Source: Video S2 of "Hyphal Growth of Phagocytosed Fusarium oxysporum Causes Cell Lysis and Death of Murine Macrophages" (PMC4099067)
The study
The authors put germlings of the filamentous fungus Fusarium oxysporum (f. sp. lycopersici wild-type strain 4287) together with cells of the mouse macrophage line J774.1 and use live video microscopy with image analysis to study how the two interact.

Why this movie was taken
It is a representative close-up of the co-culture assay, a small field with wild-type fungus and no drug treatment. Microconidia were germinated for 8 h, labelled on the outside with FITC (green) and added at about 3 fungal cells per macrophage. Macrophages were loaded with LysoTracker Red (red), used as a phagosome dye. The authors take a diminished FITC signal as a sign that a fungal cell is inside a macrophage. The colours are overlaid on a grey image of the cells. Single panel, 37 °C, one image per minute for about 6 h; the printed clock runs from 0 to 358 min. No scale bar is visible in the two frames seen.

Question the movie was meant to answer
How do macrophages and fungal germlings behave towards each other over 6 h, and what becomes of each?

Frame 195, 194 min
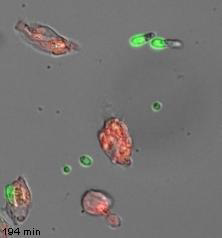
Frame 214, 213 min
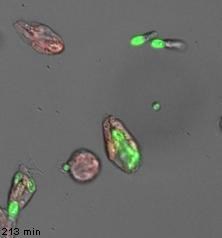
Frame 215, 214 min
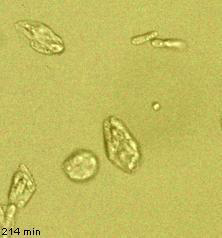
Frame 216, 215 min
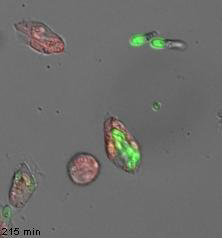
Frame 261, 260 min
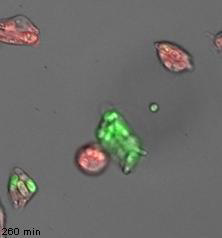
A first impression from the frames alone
FITC loss is reversible, so it reports local pH rather than whether a fungus is inside. Seen: fungi that went dark on uptake become bright again while still inside cell outlines (central from 196 min, lower-left from 176, upper-left from 327, rounded from 343). Some fungal cells were also dim in the open at 0 min. Known: fluorescein is quenched in acid and recovers when pH rises. Inference: using diminished FITC as the sign of uptake would count fungi in neutral phagosomes as outside, and late bright cells could be mistaken for escape or failed uptake.

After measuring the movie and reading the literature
Swallowed fungi re-light inside macrophages that look intact
In three of the four macrophages named, swallowed Fusarium cells that had gone dark turned green again while the macrophage outline was still there, and in one of them the green went off and on again, which suggests, but does not prove, that the label follows local acidity.

The tests that would settle the cause, a pH calibration, a neutralising drug, a membrane or viability dye and a z-stack, cannot be run on these files. What follows is the behaviour seen, with pH as the best inference.

Macrophages acidify the compartment around swallowed prey, and fluorescein goes dim in acid (established). In 3 of the 4 macrophages the reader named, fungi that had been dark turn green within a persisting outline. In the central one green stays at 4.9 +/- 0.5 units until frame 196, then reaches 21 within two frames. LysoTracker red drops by a third in just those pixels, while the rest of that cell keeps it. A second group lights at 224; there red also falls elsewhere in the cell (31 to 18), so that step may be a wider failure.

The full cycle is seen in 1 of 4 macrophages. Three lower-left germlings are bright at frame 239, dark by 243-250 and bright again from 251-252, while a free conidium and the central cluster hold steady. They stay in place, and bleaching cannot reverse. The left one recovers first and the middle one later dips alone, which favours separate compartments. Against that, their changes are correlated at 0.64 to 0.89, so a shared acid spike in a dying cell remains a real rival.

Some listed cases fail. The lower-left body green from 177 slides out to the frame edge, and the body in the rounded macrophage has no shown dark history. Dim free conidia need only uneven labelling.

In Video S1 one measured cell goes from 5-10 units to over 55 near frame 152 and keeps its outline about 100 frames more, although the free reference also rose by a third. S3 and S4 show return by eye; no clear second cycle was found, and S3 appears to be a crop of S1.

The paper reports the 196-min return and equates it with rupture and lysis; its bubble appears only at 230 min. It uses FITC loss as the sign of uptake. The movie suggests loss reports uptake plus acidification, and that return can precede ballooning. Whether any published count changes is unknown: Fig. 5 does not name FITC return as the death criterion.

The nearest opened paper shows calibrated pH flashes before final rupture in Candida phagosomes, without host lysis. What is left as new is one Fusarium macrophage with the same pattern, and a caution about reading FITC return as lysis.

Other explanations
1. Macrophage lysis at FITC return (paper's reading), about 15% for the 196-min return. For: ballooning and outgrowth follow, and host viability was not tested. Against: bubble about 34 min later by the paper's own times; red elsewhere in the cell unchanged at the 196 step; outline persists. At the 224 step red fell cell-wide, which fits a wider failure by then. Lysis fits the final permanent brightening.
2. Dying-cell acid spike in the lower-left: lysosomal leakage acidifies the cytosol (241-250), then the plasma membrane opens. About 30% for that episode. For: three germlings darken together, changes correlate 0.64-0.89, ballooning follows near 270. Against: L recovers a frame before C and R, and C later dips alone. Still a pH effect, but then no resealing.
3. Fungi on top of or beside the macrophage: about 5-10% for central and lower-left; more for the rounded-cell body and the lower-left body of 177-214. No z-stack excludes it. Against: fixed position while dark and bright, reciprocal red loss.
4. Focus, display scaling, bleaching, bad frames: under 5% for the main events (steady references); may explain the 235/237 dips and S3.
5. Fungal ammonia raising phagosome pH: not excluded; argued against for Candida.

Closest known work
Nearest: PMC6134096 (opened), mBio 2018, Candida albicans in RAW macrophages, FITC-labelled fungi with ratiometric pH: transient proton leaks before irreversible rupture, without macrophage lysis. Same: FITC recovery inside host cells, a reversible episode, then permanent brightening. Differs: calibrated pH and integrity dyes there; intensity only here. Left as new: the same pattern in a Fusarium movie, cycle in one macrophage.
PMC7713255 (opened): review; lysosome fusion preserves Candida phagosome integrity.
PMC3305454 (opened, FITC passages) and PMC4238376 (opened, FITC passages): parent and sister assays with FITC; passages read do not discuss reversal. PMC4363425 (opened for FITC terms): nothing relevant.
Not opened, abstracts only: PMC6199499, PMC3953444, PMC9302974, PMC9538179.
No Fusarium phagosome-pH paper was returned; the search covers open PMC titles and abstracts only.

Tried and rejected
Lower-left body of 177-214 as a re-lit ingested fungus: it slides out. Rounded-cell body: dark history not shown. Dim free conidia as pH evidence: not traced; uneven label suffices. Independent compartments as shown: weakened, changes correlate 0.64-0.89. One-frame dips at 235/237: downgraded, lower sharpness and L fell too. First reference boxes for the free dot and top pair in a check were misplaced and replaced; the top pair is lost near 249-251 when a macrophage takes it. S3 as a second cycle: its fall near 175-180 parallels the free box. S1 cell: values after 180 partly follow the free reference.

